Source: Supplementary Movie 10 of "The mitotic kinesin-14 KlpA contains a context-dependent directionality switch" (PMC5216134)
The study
The authors purify KlpA, a mitotic kinesin-14 motor from Aspergillus nidulans, and use TIRF microscopy to study how it moves on microtubules in different in vitro arrangements. No cells are filmed.

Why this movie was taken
It is a microtubule-sliding assay, allowing motors inside and outside a microtubule overlap to be compared on the same track. Track microtubules were fixed to the coverslip, full-length GFP-KlpA was bound, then cargo microtubules were added, with ATP in the motility buffer. This example is a parallel pair (both plus ends point the same way). Both microtubules have a bright plus end and a dim minus end. Panels, top to bottom: track microtubule (blue, HiLyte 647; a single snapshot repeated throughout), GFP-KlpA (green), cargo microtubule (red, TMR), overlay of green and red. The arrowhead marks the track's plus end. One frame per second; printed clock 0 to 100 s. Scale bar 5 µm.

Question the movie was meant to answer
How do GFP-KlpA and the cargo microtubule behave over time, and does the GFP-KlpA signal differ inside and outside the overlap?

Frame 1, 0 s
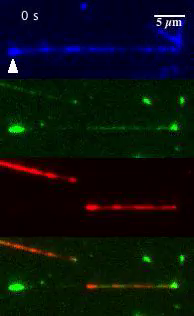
KlpA is a kinesin-14, a dimer with motor heads at the C-terminal end and an N-terminal tail carrying a second microtubule-binding site. It can therefore hold one microtubule with its heads and another with its tail, crosslinking and sliding them, as kinesin-14s do when they help organise spindles. Most kinesin-14s studied walk toward minus ends. Here ATP powers the motors while the track is fixed, so the assay can ask whether KlpA behaves differently when it binds the track alone or bridges two microtubules, and whether a parallel cargo is moved.

At 0 s a cargo microtubule about 15 µm long is already bound along the minus-end half of the roughly 28 µm track, its bright plus end facing the track's plus end. GFP-KlpA is strongly concentrated at the track's plus end, well outside the overlap, which suggests that motors walked there before filming, though preferential end binding would look the same. Little KlpA lies on the bare track between, whereas a faint, continuous line of motor fills the overlap, consistent with crosslinking. A second KlpA cluster sits where the cargo and track minus ends nearly coincide. Minus-end-directed transport within the overlap could have built it, but one frame cannot show direction.

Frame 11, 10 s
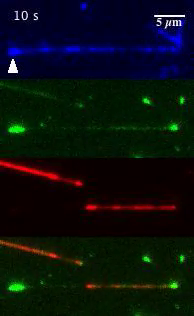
KlpA holds this parallel pair without net sliding over 10 s: the cargo's bright plus end and its minus end stay in place, so the overlap keeps its length. A parallel bridge can stall because motors facing opposite ways pull against each other, though simple tethering would look the same.

Within the overlap, the motor line drops by about half in a stretch a few micrometres behind the cargo's plus end, while KlpA in the minus-end half is maintained. A loss on one side only fits motors drifting toward minus ends between the microtubules; local unbinding could contribute, but bleaching should have dimmed the whole line, and the clusters at the track's plus end and at the shared minus ends persist without clear change.

The neighbouring microtubule, which also carries KlpA, advances its tip by about 1 µm, roughly 0.1 µm/s, while the end of its thicker, brighter part stays put, so a thin filament is probably being slid along a bundle by motors. Its tip intermittently dims as this loosely held end swings out of the TIRF layer, rather than by depolymerising. Its polarity is unclear, so it cannot tell us KlpA's direction.

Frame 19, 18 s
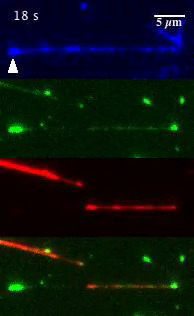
KlpA keeps the parallel pair locked. The cargo's bright plus end and its minus end have not moved by 18 s, so motors in the overlap still produce no net sliding. KlpA remains visible right at the cargo's plus end, but the stretch just behind it stays at about half its starting level, so the thinning seen at 10 s is lasting. KlpA a few micrometres from the minus ends has meanwhile become brighter, as expected if motors drift toward minus ends inside the overlap, though exchange with solution could also reshape the line. The clusters at the track's plus end and at the shared minus ends neither grow nor shrink clearly, as expected if arrival and loss nearly balance or if the motors there are simply held.

The new event is off this track. By 17 s a compact KlpA cluster appears abruptly beside the neighbouring microtubule, together with extra tubulin signal that thickens it by 18 s. Probably another microtubule, with KlpA concentrated at its end, is settling alongside from solution. The neighbour's own tip makes no net advance in this interval, so its earlier slide has stopped.

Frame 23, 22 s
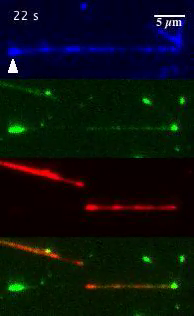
KlpA still holds the parallel pair without sliding it: neither end of the cargo shifts between 18 and 22 s. The motor also keeps its distribution, with a faint line through the overlap, a cluster at the shared minus ends and the large accumulation at the track's plus end. No KlpA can be followed moving along the track or the overlap, so this interval adds nothing about direction.

On the neighbouring microtubule, the KlpA cluster that arrived by 17 s stays put along with its extra tubulin, so the newcomer is stably tethered rather than gliding. The neighbour's thin free tip dims at 19 and 21 s but returns to the same length, which supports swinging over shrinkage. Its tip-bound KlpA spot persists through 20 s, then fades at 21 s and is nearly gone at 22 s, although the tubulin tip is then bright. Motor may have detached there, or the swinging tip may have been caught differently in the two channels.

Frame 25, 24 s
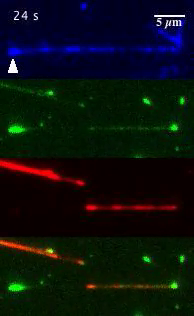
KlpA still holds the parallel pair locked: both cargo ends stay where they were, and the faint motor line in the overlap and the clusters at the track's plus end and the shared minus ends keep their places. Slight brightening and fading along the overlap is no larger than frame-to-frame flicker over these two seconds, so it gives no direction.

On the neighbouring microtubule, the newcomer's KlpA cluster holds position until 23 s, then shifts about 0.4 µm toward the neighbour's free tip by 24 s, and the tubulin shoulder shifts with it. Motor and microtubule end moving together suggests that the newcomer itself moved, rather than KlpA walking along it. This could be the start of sliding or a loosely attached end flexing; one step cannot separate them.

The KlpA spot at the neighbour's free tip is visible again at 23 and 24 s, so its fading at 21 to 22 s was reversible: the swinging tip probably carried it out of the TIRF layer, although rebinding is possible.

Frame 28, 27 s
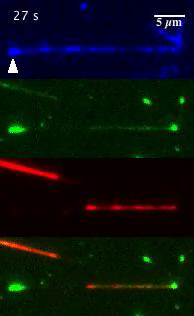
KlpA's attachments on the neighbouring microtubule have changed while the parallel pair stays locked. The newcomer's KlpA cluster creeps roughly another 0.4 µm toward the neighbour's free tip by 26 s, now drifting over consecutive frames, which favours sliding slightly over simple flexing. At 27 s the cluster and the tubulin shoulder beside it vanish together. The extra tubulin along the rest of the bundle does not drop, so the newcomer is still attached: its loose end has either folded into line with the bundle or swung briefly out of the TIRF layer, taking its KlpA out of view. The neighbour's thin tip and tip-bound KlpA are bright at 25 s, then fade together at 26 and 27 s, consistent with another outward swing.

On the main track, both cargo ends hold position. The KlpA line in the overlap is now weighted toward the minus-end half, having thinned behind the cargo's plus end since 0 s, as minus-end-directed drift would produce. Both end clusters persist, and the bridge still gives no net sliding.

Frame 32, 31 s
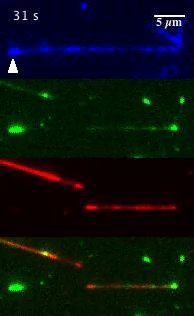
KlpA on the neighbouring microtubule regains a compact cluster at 28 s, now in line with the bundle near the end of its brightly labelled part. The cluster then moves about 1 µm away from the free tip by 31 s, roughly 0.3 µm/s, reversing its earlier creep. The end of that bright part barely shifts, so this is the first sign of KlpA moving relative to visible tubulin, perhaps as a group of motors walking. KlpA carried on a second microtubule whose end is hidden in the bundle would look similar, and unknown polarity leaves the direction unassigned. Its return suggests that the loss at 27 s was a brief swing, after which the newcomer's end settled into the bundle.

The neighbour's free tip is bright again at 29 and 31 s but lacks its clear KlpA spot, so motor signal there does not simply follow the tubulin.

On the main track, both cargo ends stay put. Inside the overlap, a brighter KlpA patch in the minus-end half shifts about 0.8 µm toward the minus ends between 28 and 31 s. This is a direct, if faint, hint of minus-end-directed movement between the two microtubules, and motor in that region is now about twice its level at the start.

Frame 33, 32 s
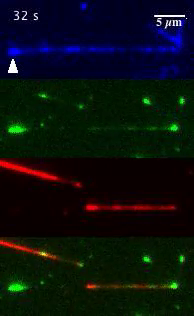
KlpA is again bound at the neighbouring microtubule's free tip: its spot is back at 32 s, although the tubulin there is dimmer than at 31 s. Its absence at 31 s was therefore not permanent bleaching or loss. If the two channels are exposed slightly apart, a swinging tip could show motor without tubulin and then the reverse; fresh KlpA binding is also possible.

The compact KlpA cluster shifts roughly another 0.3 µm away from that tip, continuing its reversal. The end of the brightly labelled part may draw back slightly, so a second microtubule carrying the cluster remains as plausible as motors walking. The fainter KlpA along the shaft fades within the same second, too quickly to interpret as directed transport.

KlpA still holds the parallel pair without sliding. The brighter patch in the minus-end half of the overlap persists with little further shift in this single second, so it is more durable than flicker.

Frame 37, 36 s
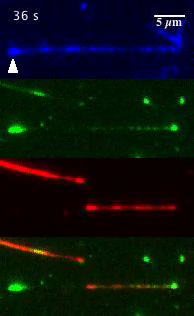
KlpA on the neighbouring microtubule keeps moving away from its free tip, by about another 0.9 µm over 4 s (roughly 0.2 µm/s), while the end of the brightly labelled part does not retreat with it. The extra tubulin that arrived at 17 s also stays behind where the cluster has left. This weakens my suggestion at 32 s that a second microtubule carries the cluster, and makes motors walking as a group more likely. Fainter KlpA returns along the shaft at 33 s and persists, so its loss at 32 s was probably the filament leaving the TIRF layer briefly.

The free tip also shifts sideways by about 0.7 µm. Its tubulin and KlpA vanish together at 34 s and return at 35 s, as a swinging end would. By 36 s its tubulin is bright but its KlpA is faint, so that motor signal varies independently too.

KlpA still holds the parallel pair without sliding. The bright patch in the minus-end half of the overlap has edged to about 1 µm nearer the minus ends than at 28 s, roughly 0.1 µm/s, while both end clusters keep their motor.

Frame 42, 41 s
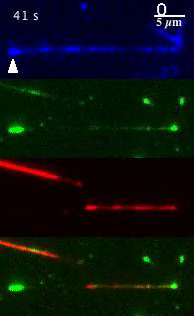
KlpA on the neighbouring microtubule continues away from the free tip but loses its compactness. The cluster shifts about 0.7 µm, mostly by 39 s, then slows, dims and stretches along the shaft, while the end of the brightly labelled part stays put. Motors moving together and then separating at different speeds, with some unbinding, would explain this. Spreading is harder to explain if the cluster rides rigidly on a hidden microtubule's end, so walking gains support, still without an assigned direction.

KlpA reappears at the free tip at 37 s, then fades again by 41 s. The tubulin there and in the thin segment behind it dims from 40 s, but the tip keeps its length, again consistent with swinging out of the TIRF layer rather than shortening.

KlpA holds the parallel pair without sliding: both cargo ends and both end clusters remain. The motor in the overlap, however, now lies on average about 1.3 µm nearer the minus ends than at 0 s, because the plus-end half has thinned while the minus-end half has gained. With the total little changed, redistribution toward minus ends explains this better than bleaching. The brighter overlap spot at 41 s itself stays in place.

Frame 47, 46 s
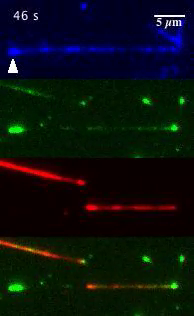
KlpA may now be showing itself on the bare part of the track. From about 44 s a faint patch becomes discernible there, and at 46 s it lies roughly 2.5 to 4 µm beyond the cargo's plus end, on the side facing the track's plus end. It seems slightly nearer that end at 46 s than at 44 s, as motors walking toward plus ends outside the overlap would be. It is close to background, though, so binding and unbinding at different sites could look the same.

KlpA still bridges the parallel pair without sliding it. Motor stays along the overlap, weighted toward the minus-end half, and at both end clusters.

On the neighbouring microtubule, the shaft cluster has become a diffuse streak but is still advancing away from the free tip, by about 0.6 µm in 5 s, roughly half its earlier speed, as if the motors slowed and dispersed. The free tip's tubulin brightens abruptly at 44 s and its KlpA is strong again by 46 s, with tip length essentially unchanged, so this end swung back toward the surface rather than regrew.

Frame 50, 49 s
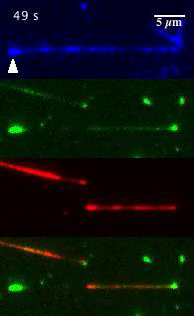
KlpA still bridges the parallel pair without sliding it, and the possible signal on the bare track has not become convincing transport. The faint patch beyond the cargo's plus end may edge another half micrometre toward the track's plus end by 47 s, then dims and lingers, so brief binding and release fits about as well as walking. Motor persists along the overlap and at both end clusters. Near the minus-end cluster, a brighter overlap spot sits about 0.5 µm closer to the minus ends at 49 s than at 45 s, which again leans toward minus-end-directed movement inside the overlap.

On the neighbouring microtubule, KlpA at the free tip is weak at 47 s, then bright at 48 s while the tubulin there is dim; at 49 s both are bright but slightly offset. A tip swinging between separate channel exposures would explain this. The free tip and the end of the thick segment both now lie about 0.5 µm farther along than at 46 s, so the bundle may have slipped lengthwise. The shaft streak dims but keeps drifting away from the tip. Farther from the tip, tubulin and KlpA both weaken at 49 s, perhaps because the bundle is lifting.

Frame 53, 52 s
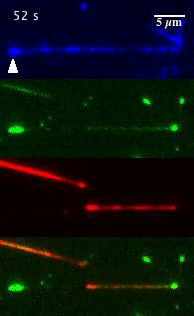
KlpA still bridges the parallel pair without sliding it: both cargo ends hold position from 49 to 52 s, and motor persists along the overlap and at both end clusters. A faint KlpA spot becomes discernible on the bare track at 52 s, roughly 6 µm beyond the cargo's plus end. It could be a motor travelling outside the overlap or a fresh landing, and one appearance gives no direction.

On the neighbouring microtubule, tubulin farther from the free tip is bright again by 51 s, with KlpA visible beside it, which favours brief lifting as the cause of the dimming at 49 s. At 52 s the tip has swung sideways by about 0.5 µm and the thin segment behind it brightens, blurring the step to the thicker part. That part probably settled nearer the surface rather than growing. KlpA at the tip fades at 50 s, returns at 51 s and is faint at 52 s despite bright tubulin, so swinging between exposures or motor exchange remains possible.

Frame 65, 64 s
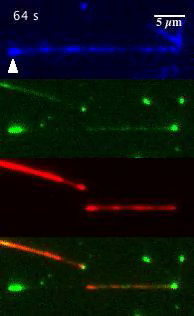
KlpA on the neighbouring microtubule moves away from its free tip: a diffuse, brighter stretch of motor shifts about 3 µm along the bundle by 64 s (roughly 0.25 µm/s), while the end of the thick tubulin segment stays nearly fixed. It continues the patch seen since 28 s, which has now covered nearly 8 µm at about 0.2 µm/s overall, while the tubulin added at 17 s stays along the bundle behind it. This favours motors walking over a hidden moving microtubule. The free tip's bright cap over a dimmer shaft resembles a plus end; if it is one, the travel is minus-end-directed, but that polarity is a guess.

The tip's tubulin dims, most clearly near 54 and 60 s, then brightens by 62 s, and its KlpA is strong at 64 s, again fitting a swinging end.

KlpA holds the parallel pair without sliding, keeping both end clusters. Inside the overlap, the motor that had gathered in the minus-end half has thinned, and more KlpA has appeared in the middle of the plus-end half, so motors probably leave toward the minus ends while others bind behind them. The spot seen on the bare track at 52 s is gone by 54 s with no traceable run, so it was probably brief binding or noise.

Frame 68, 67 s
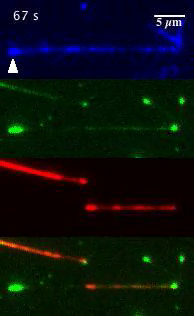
KlpA stays attached to the neighbouring microtubule's free tip while that tip swings about 1 µm sideways, away from the main pair, between 64 and 67 s. The end of the thick segment shifts by roughly half as much, so the filament seems to pivot from a more firmly held region farther back. Tubulin and KlpA at the tip dim together at 65 s and recover together by 67 s, with no lasting change in length, as expected for thermal bending through the TIRF layer. At 67 s the KlpA spot lies slightly behind the tubulin tip along the swing, which supports the earlier idea that the two channels are exposed at different moments. KlpA along this shaft is dimmer than at 64 s, because its travelling patch has reached the edge of the filmed area and is passing out of view.

KlpA still bridges the parallel pair without sliding it, and both end clusters persist. A barely detectable trace of motor about 2 µm beyond the cargo's plus end at 67 s may be KlpA on the bare track, but it gives no direction.

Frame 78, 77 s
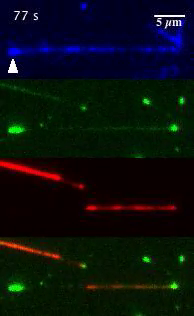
KlpA stays on the neighbouring microtubule's free tip while that tip bends back. It moves about 0.9 µm toward the main pair, nearly reversing the earlier swing, whereas the end of the thick segment shifts only about 0.2 to 0.3 µm. This supports a thin, flexible end pivoting from a more firmly held bundle, with no sustained gliding. Tip KlpA is faint at 75 s and bright again at 77 s, and the thin segment dims without shortening, consistent with lifting or motor exchange. When the tip is in focus it now carries clearly more KlpA than in the first 40 s, although its tubulin is no brighter, so motor is probably accumulating at this end.

KlpA still bridges the parallel pair without sliding it, but its overlap line is about a third fainter than at 0 s, most of all a few micrometres behind the cargo's plus end. Immobile KlpA clusters elsewhere keep their brightness, so bleaching alone cannot explain this; unbinding, or movement toward minus ends that is not fully replaced, is more likely. The end clusters look unchanged, though near-saturation could hide modest change.

A faint KlpA trace holds at about 2.5 µm beyond the cargo's plus end on the bare track from about 70 s. It stays too nearly in place to reveal a direction.

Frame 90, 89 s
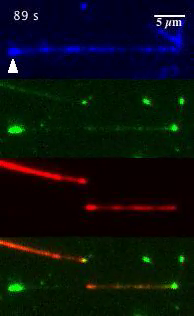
KlpA keeps bridging the parallel pair without sliding it; both cargo ends hold position through 89 s. On the bare track, KlpA now gives its clearest run: the faint trace resting about 2.5 µm beyond the cargo's plus end leaves at about 80 s and reaches about 4.5 µm beyond it by 89 s, moving toward the track's plus end at roughly 0.2 µm/s. It is dim, so successive binding events are not fully excluded, but a steady shift over about ten frames fits plus-end-directed walking on a single microtubule. Inside the overlap, a brighter patch shifts the other way, about 1.7 µm toward the minus ends between about 80 and 86 s, before resting. Both end clusters persist.

The neighbouring microtubule's free tip swings about 0.9 µm away from the main pair, with about half of that after 87 s, while the end of its thick segment barely moves. Its tubulin nearly vanishes at 78 and 82 s and recovers at unchanged length, again consistent with thermal bending of a loosely held end. KlpA stays at this tip, weaker at 85 s and bright at 89 s. KlpA farther back on its shaft continues to fade, probably through unbinding.

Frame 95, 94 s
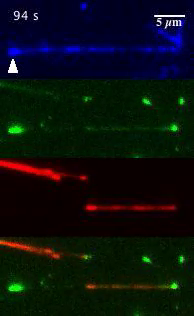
KlpA on the neighbouring microtubule now appears to sit on a bundle that is splaying. A step at the end of the thick segment opens by 94 s into two strands about 0.8 µm apart. One strand stays nearly in place, while the other bends away from the main pair and seems to continue into the thin tip. At least two microtubules are therefore bundled here, as suspected since 17 s. Their ends are probably loosely bridged, so thermal bending can part them. The free tip stays put until 93 s, then jumps about 0.6 µm away from the main pair, and its tubulin and KlpA dim together, as lifting would predict. The shoulder on the bent strand lies close to where the newcomer's end first settled, so that microtubule probably never travelled with the KlpA patch that left along the shaft between 28 and 67 s, which supports walking for that movement.

KlpA still bridges the parallel pair without sliding it, with the overlap line and both end clusters retained. The two small KlpA spots that lie beside the bare track's axis barely move, so they are probably stuck to the coverslip; the faint traces on the axis itself are separate from them.

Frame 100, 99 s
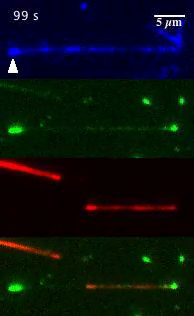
KlpA still bridges the parallel pair with no net sliding, and both cargo ends remain where they were at 0 s. The overlap keeps its patchy motor line. A short streak of KlpA on the overlap side of the shared minus-end cluster is clearer by 98 to 99 s, brighter than at any time in the previous half minute. It fits motors arriving toward minus ends between the microtubules, although no single spot can be followed all the way into it. The plus-end cluster on the track persists outside the overlap.

The splayed bundle has closed to a single visible end by 99 s, either because its strands came back together or because one lifted out of the TIRF layer. Its thin tip dims by 96 s, flashes bright with KlpA at 97 s, then vanishes at 98 s, too abruptly for ordinary shrinkage. Faint KlpA spots just beyond the tip remain visible without it, so some earlier mismatches between tip motor and tubulin probably reflected KlpA stuck to the coverslip.

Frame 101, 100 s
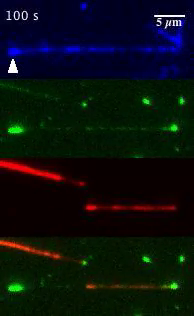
KlpA returns together with the neighbouring microtubule's free tip. About 3.5 µm beyond the thick bundle, the tubulin tip reappears within one second, carrying a bright KlpA spot. Regrowth over that distance would be far too fast, so the filament must have lifted out of the TIRF layer at 98 to 99 s and swung back. The tip and motor brighten together, so most of this signal rides on the microtubule. That narrows my note at 99 s: of the KlpA spots just beyond the tip, only the dim one that keeps its place is a good candidate for motor stuck to the glass. In frames with a bright tip, KlpA there is now about twice what it was in the first 20 s, so this free end has gathered motor.

KlpA ends the movie still bridging the parallel pair with no net sliding. Motor remains along the overlap and at the shared minus ends, while the large cluster outside sits at the track's plus end. Both clusters predate filming, but the motion seen during it points the same way: KlpA in the overlap drifted toward the minus ends, and one faint trace on the bare track moved toward the plus end at 80 to 89 s. The overlap drift is the firmer of the two, because the bare-track signal is close to background.

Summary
KlpA can hold one microtubule with its C-terminal motor heads and another with its N-terminal tail. Here it bridged a parallel pair from 0 to 100 s without net sliding, and both cargo ends stayed in place. In a parallel pair, motors facing opposite ways may oppose one another and stall the bridge, though passive tethering would look the same.

KlpA formed a faint line in the overlap, about five times brighter than on the bare track. Over the first 35–40 s its average position shifted about 1.3 µm toward the minus ends: the line halved behind the cargo's plus end by about 10 s and doubled in the minus-end half by about 30 s. By 100 s the line was about 30% weaker. Immobile clusters kept their brightness, so bleaching explains little of this. A large cluster at the track's plus end and a smaller one at the shared minus ends persisted throughout.

The neighbouring KlpA-bearing bundle was looser. Another microtubule joined it at 17 s, its free tip swung in and out of the TIRF layer, and its strands splayed at 94 s. A KlpA patch travelled nearly 8 µm along it, away from the tip, between 28 and 64 s at about 0.2 µm/s. The added tubulin stayed behind, so motors probably walked, but polarity is unknown.

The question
The movie answers most of it. The parallel cargo does not slide: compare 0, 46 and 100 s. KlpA differs between the two settings. Inside the overlap it forms a line with a cluster at the minus ends; outside, it is sparse on the bare track and concentrated at the plus end (0, 67 and 100 s).

Motion inside the overlap is biased toward minus ends, at roughly 0.1–0.2 µm/s, seen in the early redistribution and in patches at 28–36 and 45–56 s. Outside, one faint trace moved about 2 µm toward the plus end at 80–89 s, roughly 0.2 µm/s. The inside direction is reasonably supported; the outside one rests mainly on that dim run, and both end clusters predate filming. Opposite preferences on single microtubules and in parallel overlaps are also described for KlpA elsewhere (PMC11055046).

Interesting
1. KlpA accumulates strongly at the track's plus end but keeps only a weak, steady patch at the cargo's plus end inside the overlap (0–100 s). Simple affinity for plus ends therefore seems insufficient, although the cargo was added later. I am confident of the contrast, less of its cause. Loading motor after the pair forms, with and without ATP, would test it.

2. Other track-channel filaments meet the track near its minus end, beside the KlpA cluster, and each carries its own KlpA cluster at the far end. The minus-end cluster did not visibly grow while motor drifted toward it, so crosslinking at this junction, rather than delivery alone, could hold motor there. This is a modest-confidence alternative; near-saturation or loss from the end could also hide growth. Isolated pairs, and photobleaching the cluster to watch recovery through the overlap, would separate them.

3. KlpA on the neighbour's swinging free tip roughly doubled over the movie while the tubulin there stayed equally bright (compare 18, 67 and 100 s). Motor probably gathers at this end while the patch farther back moves away from it. If the bright-capped tip is a plus end, this single bundle repeats the split seen on the main track. I am fairly sure of the accumulation, but the polarity is a guess. Polarity-marked, fully anchored microtubules with simultaneous two-channel imaging would test this.

